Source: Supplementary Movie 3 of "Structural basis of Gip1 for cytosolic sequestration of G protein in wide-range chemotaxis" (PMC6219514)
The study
The authors examine the structure of Gip1, a protein that binds heterotrimeric G proteins, and test how Gip1 and mutated versions of it affect the behaviour of Dictyostelium discoideum cells exposed to the chemoattractant cAMP.

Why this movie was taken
It is one of four micropipette assays, each with a different cell line. Here the cells lack the gip1 gene (gip1Δ) and carry only the empty vector. Cells developed to be chemotactically competent were seeded on a glass-bottom dish. A micropipette filled with 100 µM cAMP, under constant pressure of 10 hPa, makes the gradient; it enters from the right with its tip near the centre. Single greyscale panel, apparently transmitted light; no fluorescent marker is visible, and the ATTO 633 dye added to the pipette is not shown. Images are 1 min apart for 120 min (120 frames). Scale bar 50 µm.

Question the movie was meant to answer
How do cells without Gip1 move and distribute themselves around the cAMP source over time, at different distances from the tip?

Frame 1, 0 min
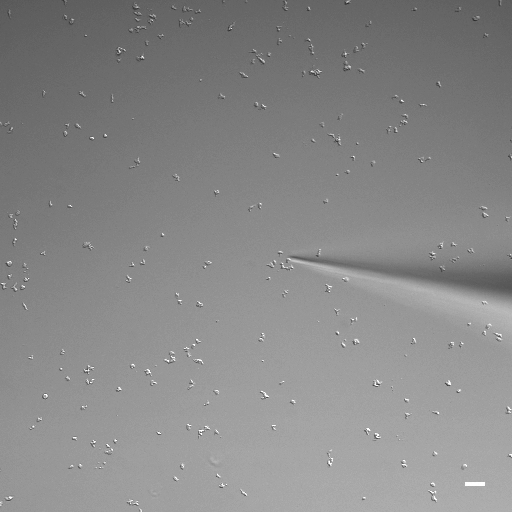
These are starved Dictyostelium amoebae, developed until they can sense and crawl toward cAMP. In wild-type cells, cAMP binds the surface receptor cAR1, which activates the heterotrimeric G protein Gα2βγ; Ras, PI3K and other pathways then bias actin assembly toward the side facing the source, while myosin II contracts the rear. From other work, Gip1 holds a pool of G proteins in the cytosol, and stimulation shifts some of it to the membrane, which helps cells keep reading gradients when background cAMP is high. These cells lack Gip1, and the empty vector restores nothing. The pipette should expose them to steep, concentrated cAMP near its tip and weaker cAMP farther out, so the test is whether their guidance fails at particular distances, most plausibly close in.

At this point the population shows no organisation around the source. Cells lie singly or in small, loose groups out to roughly 600 µm or more, some rounded, others elongated or with several short projections, and without a shared orientation toward the tip. About ten sit beside the tip, but one frame cannot say whether they migrated there or simply settled there. The small groups probably reflect seeding or the cell–cell adhesion that comes with development.

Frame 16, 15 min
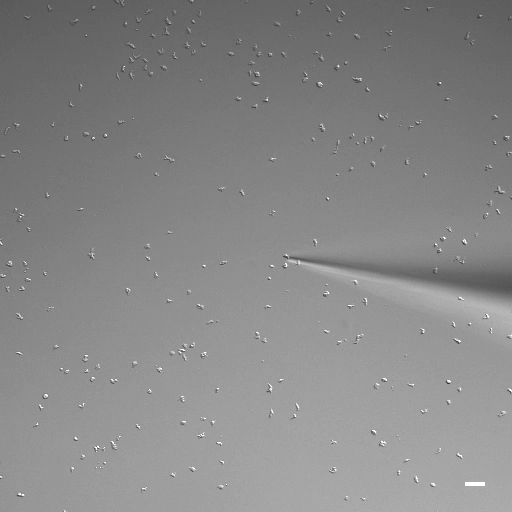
The gip1Δ cells are motile, but the population is barely converging on the cAMP source. Over these 15 minutes, several loose groups far from the tip broke up into separate cells. Cells beyond about 300 µm shifted by some 25 µm on average in differing directions, with only about 8 µm of it inward, while a few rounded ones stayed put. The crawling machinery therefore works without Gip1, with actin-driven protrusions still forming and retracting; a shared direction is at most a faint bias.

Beside the tip, the initial group now appears as about five bodies, not because cells left but because they drew together. An irregular chain about 35 µm long contracted into one compact body within five minutes, probably several cells in contact. Two others crawled a few tens of micrometres to the tip and joined there, while the cell that began at the opening moved a short way along the shaft. So a few cells beside the source did approach it, although none came from farther out to add to them, and cells about 100–300 µm away made no consistent net advance. One plausible explanation is that strong cAMP near the source activates receptors and G proteins all around the cell, weakening the front–back difference. Slow early orientation or incomplete development could look the same, so 15 minutes does not establish a guidance defect.

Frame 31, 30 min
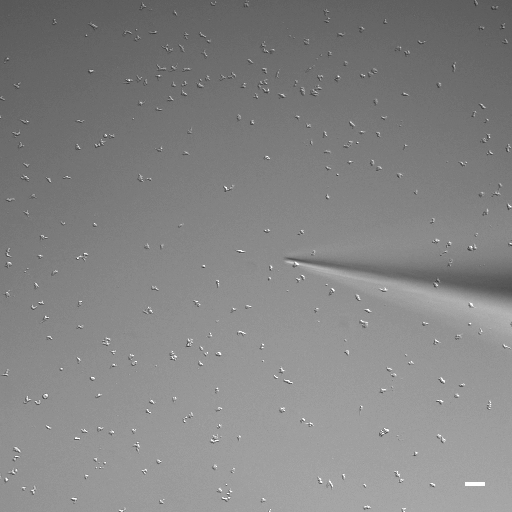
The gip1Δ cells now show clear distance-dependent guidance: the far population is edging inward while cells near the source still fail to gather. Cells beyond about 450 µm made some 25 µm of net inward progress, and the large group several hundred micrometres beyond the tip, on the side away from the scale bar, advanced by roughly 30–45 µm on average. A few rounded cells elsewhere have not moved, so this is crawling, not stage drift. Cells on the scale-bar side made almost no progress, so the bias is partial. It suggests that receptor-to-actin signalling can still read weak cAMP without Gip1.

Beside the tip, the small cluster loosened. One cell crept some 50 µm away along the shaft, and others settled below it. Cells within about 200 µm keep changing shape and moving, with no net approach, so they look misdirected rather than paralysed, although they cover less ground than the outer cells. This fits the idea that strong cAMP saturates their signalling and erases the front–back difference, but G-protein distribution is not visible here and the numbers near the tip are small.

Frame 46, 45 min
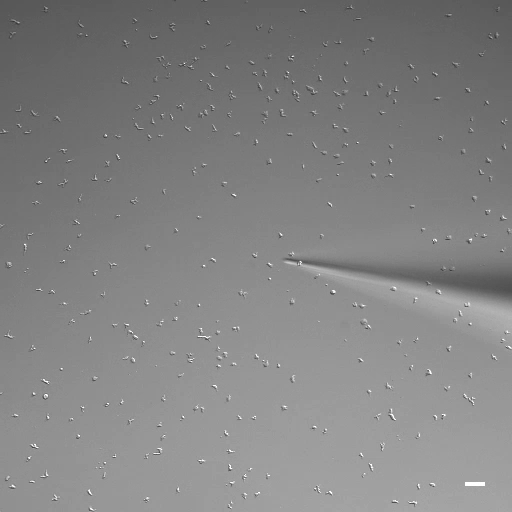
The outer gip1Δ cells are now moving inward more clearly, so without Gip1 they can still turn a weak cAMP gradient into directed crawling. The large group beyond the tip has advanced by roughly 35–60 µm on average, and many cells on the side opposite the shaft have also shifted inward, by about 30 µm. A few rounded cells have not moved, which rules out stage drift. Guidance is therefore no longer confined to one group, though cells across the shaft side and scale-bar side gained only some 5–20 µm. Outer cells also crawl faster than at the start, perhaps because they are further developed or because cAMP stimulates their motility. Many migrating cells are elongated or forked, and a few touch in short rows; cAMP relayed between neighbours could contribute to their guidance, but it is not visible here.

Around the tip, cells come and go without accumulating: about five remain close by. Net inward progress falls steeply toward the source, from some 36 µm beyond 450 µm to about 6 µm at 200–300 µm. This strengthens the distance-dependent picture and fits receptor–G-protein signalling becoming nearly uniform in strong cAMP, although the outer cells have not yet reached that zone.

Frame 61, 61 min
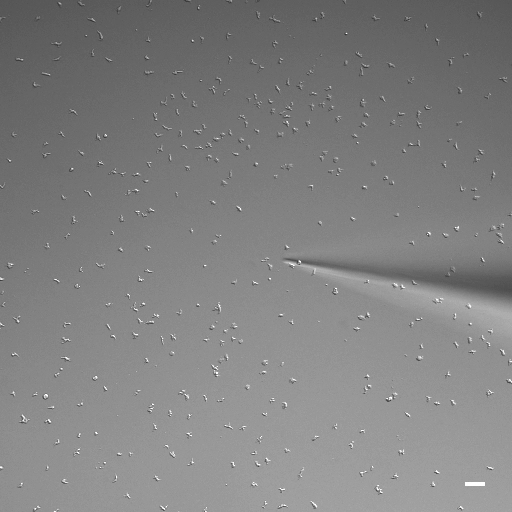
The outer gip1Δ cells are still climbing the cAMP gradient, and more of them now take part. The dense group beyond the tip has moved inward by roughly 45–85 µm, and the loose groups diagonally between the far edge and the scale-bar side, which were less coherent before, have crept about 45 µm toward the source. Rounded cells among them stay fixed. New cells crawl in from beyond the field, several for each one that leaves, so weak, distant cAMP probably still biases actin assembly without Gip1.

The rear of the population advances more clearly than its front: cells beyond 450 µm gained some 54 µm, those at 200–300 µm only about 13 µm, so the dense group is starting to compact. That would fit guidance weakening where cAMP is stronger, but its sparse front, about 180–200 µm from the tip, contains few cells.

Around the tip, only about six to eight cells are present, a change within the earlier coming and going. Those cells still change shape and position, but they crawl at roughly half the speed of the outer cells, so reduced movement as well as poor guidance could limit accumulation.

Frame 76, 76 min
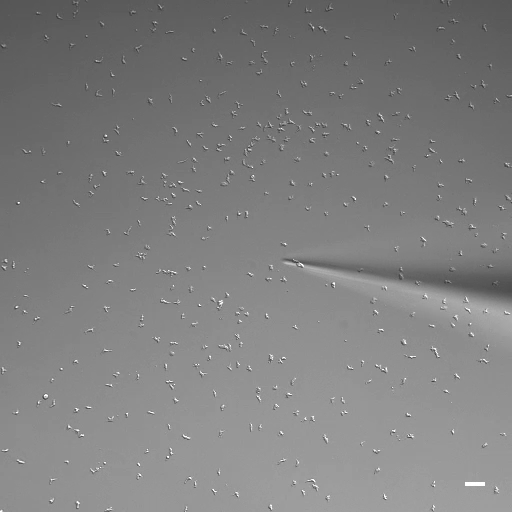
The outer gip1Δ cells are still turning weak cAMP into inward crawling, and their advance is beginning to gather them into a loose, uneven arc around the source. The densest band beyond the tip has moved in by very roughly 45–65 µm, and groups on the side opposite the shaft by some 50–70 µm, so crowding now lies mostly about 180–340 µm from the tip. A few rounded cells remain fixed.

Two short alignments came and went. On the diagonal toward the scale-bar side, about six cells lay end to end along the inward direction around 61–66 min, yet crept only some 10–25 µm before the row broke up. Opposite the shaft, around 65–69 min, cells lined up side by side across their direction of travel, like a front rather than a file. Development-linked adhesion and cAMP relay could align neighbours, but neither row lasted or carried cells along it, so neither is a stream.

Cells 200–300 µm from the tip, including small touching groups, advanced only about 23 µm, half as far as those just behind them. Only five or six cells sit beside the tip. Both observations fit guidance or movement fading as cAMP rises, perhaps through near-uniform G-protein activation. Still, adhesion could hold the groups, and most of the arc is still travelling, so a firm inner limit is unproven.

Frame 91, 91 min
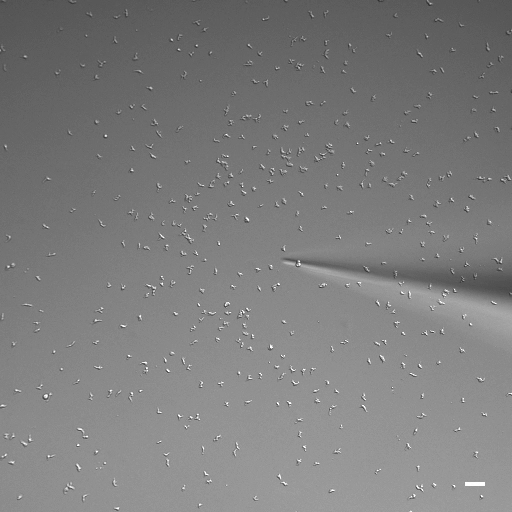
The gip1Δ cells farther out keep climbing the cAMP gradient and catch up with slower cells ahead of them, so the population is stacking into a fuller, broken arc. Cells of the dense band beyond the tip advanced by roughly 45–60 µm, and the band now lies mostly 200–280 µm away, with scattered cells ahead of it. Trailing cells opposite the shaft also moved inward, while a few rounded cells stayed fixed.

On the diagonal toward the scale-bar side, the inner crowd lies about 160–200 µm from the tip. Cells there reshape and exchange neighbours as others arrive from behind, yet they still crept inward by about 30 µm, against some 50 µm for cells farther out. Most of that movement was toward the tip, so these inner cells have not lost their bearings; across the whole ring at 100–200 µm, both speed and directional bias are lower than outside it. Strong cAMP activating G proteins almost evenly around each cell could weaken the bias, and crowding or adhesion could slow the cells.

Only about five cells remain close beside the tip. The dense band is still travelling, so a common stopping distance is not yet shown.

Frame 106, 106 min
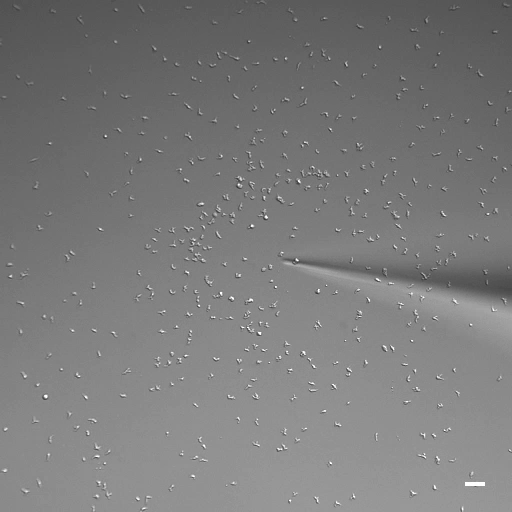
The gip1Δ population is still funnelling inward, but cells slow as they near the cAMP source, leaving a fuller, broken arc around a sparse centre. Cells beyond 300 µm gained about 50 µm, as in the previous interval, those at 200–300 µm about 36 µm, and those at 100–200 µm only about 18 µm. The slowing therefore goes with distance from the tip rather than with time. The dense band beyond the tip now lies mainly 150–240 µm away, and cells opposite the shaft and on the shaft and scale-bar sides also moved inward.

The inner crowd toward the scale-bar side loosened, and some cells reached about 120–150 µm, so the 160–200 µm noted earlier is not a fixed boundary. Cells at this inner edge are a mixture of compact, many-pronged and elongated shapes, only slightly more compact on average than outer cells, so shape alone does not show a loss of polarity; a few bright, thick bodies may be cells pressed together. Near-uniform G-protein activation in strong cAMP could blunt the final approach, although contact between crowded cells could also slow it.

Only about six cells remain close to the tip, so arrivals are still not becoming accumulation there.

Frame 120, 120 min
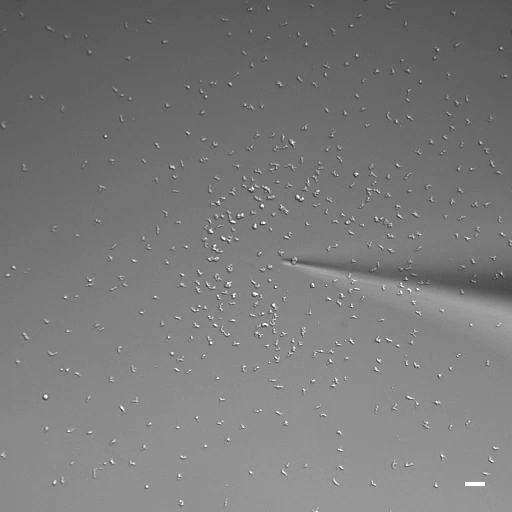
The gip1Δ population ends the recording still converging but only just approaching the cAMP source, so inward crawling has built a broken ring rather than a cluster at the tip. The dense band beyond the tip gained roughly 30–50 µm and now lies mostly 130–200 µm away, while more cells have gathered alongside the shaft, filling in that side. The inner edge crept to about 100–120 µm on several sides, and a few newcomers went farther, so the cells within 100 µm rose from about nine to about fifteen. The sparse centre is shrinking slowly and has no fixed boundary.

Cells at the inner edge keep changing shape, and several form thick, compact bodies, probably cells piled together. Those at 100–200 µm still make net progress inward, about 20 µm in this interval, but more slowly and less directly than cells outside; only about six sit right beside the tip, much as an hour ago, and these hardly travel. Without Gip1, then, cells read weak cAMP well at a distance, while both directional bias and speed fall where it is strong, probably in part because G proteins become activated almost evenly around them. G-protein distribution is not visible, crowding could contribute, and the slow ongoing advance means the final distribution is not settled. In the companion movie, Gip1-expressing cells do pile up at the tip, which supports a role for Gip1, although more of those cells began near the source.

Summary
Starved Dictyostelium amoebae sense cAMP through the receptor cAR1, whose heterotrimeric G protein signals to Ras, PI3K and other pathways that bias actin assembly up the gradient. In other work, Gip1 holds a cytosolic reserve of G proteins that moves to the membrane on stimulation and helps cells keep reading gradients when cAMP is high [PMC8369479]. These cells lack Gip1.

At 0 min they were scattered without a shared orientation. By 15 min they were crawling and loose groups had dispersed, with only a faint inward bias. Distant cells advanced clearly by 30 min and more strongly by 45 min, and cells kept entering from beyond the field, nearly doubling the number in view. Outer cells roughly doubled their crawling speed over the movie, whereas cells near the tip did not. From 76 to 91 min the arrivals crowded into a broken arc, as cells behind caught up with slower cells ahead. By 120 min this had become an uneven ring, mostly 130–200 µm from the tip, around a sparse centre. Roughly five to eight cells stayed close to the tip for most of the movie, so long-range sensing persisted while guidance and speed were both weak close in.

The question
Without Gip1, distant cells migrate inward, but few complete the approach, so they collect in a ring rather than at the source. The movie answers the descriptive question fairly clearly: net inward progress falls with proximity, late in the movie from about 50 µm per 15 min beyond 300 µm to about 20 µm at 100–200 µm and almost none within 100 µm. The ring is not settled, because its inner edge was still creeping inward, reaching about 100–120 µm on several sides.

The companion movie of Gip1-expressing cells helps attribute the gap. There, cells 200–450 µm away oriented earlier (about 20–27 µm inward at 15–30 min, against about 10 µm here), and the number within 100 µm rose from about 15 to 50, against about 12 to 15 here. Cells with the D208A mutant Gip1 also left a sparse centre. Two cautions remain: more Gip1-expressing cells began near the tip, and they too slowed at 100–200 µm, so slowing alone is not a sign of Gip1 loss. The mechanism is answered only partly. Near-uniform G-protein activation in strong cAMP fits, but neither G proteins nor the gradient is visible.

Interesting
1. The ring's inner edge moved inward, from about 180–200 µm on the far side at 61 min to about 100–120 µm on several sides at 120 min. Cells may slowly adapt or lose surface receptors, the gradient may weaken, or these may simply be slow travellers still arriving. The movement is fairly certain, its cause unknown. Imaging the ATTO 633 gradient and labelled cAR1 together would separate these.

2. Cells near the source crawl more slowly as well as less directly, yet their shapes overlap strongly with those of outer cells, being only slightly more compact. Strong cAMP may therefore blunt both steering and speed without abolishing protrusion. I am fairly confident of the speed difference, less of its cause, since crowding could also slow cells. Tracking Ras and actin reporters at low density, and in uniform cAMP doses, would test it.

3. The field gained many cells, yet only brief rows formed (61–69 min), one a short file that barely moved and one a side-by-side front, and no lasting streams. Gip1-expressing cells do form chains of cells late in their movie, and in other work starved gip1Δ cells make small aggregates where wild-type cells make streams [PMC8369479]. Weak streaming may thus come from losing Gip1, from lower cell density, or from steady cAMP suppressing neighbour-to-neighbour relay. The absence of streams is clear, the cause speculative. Matched densities, a no-cAMP pipette, a cAMP reporter and cells lacking adenylyl cyclase A would test these.

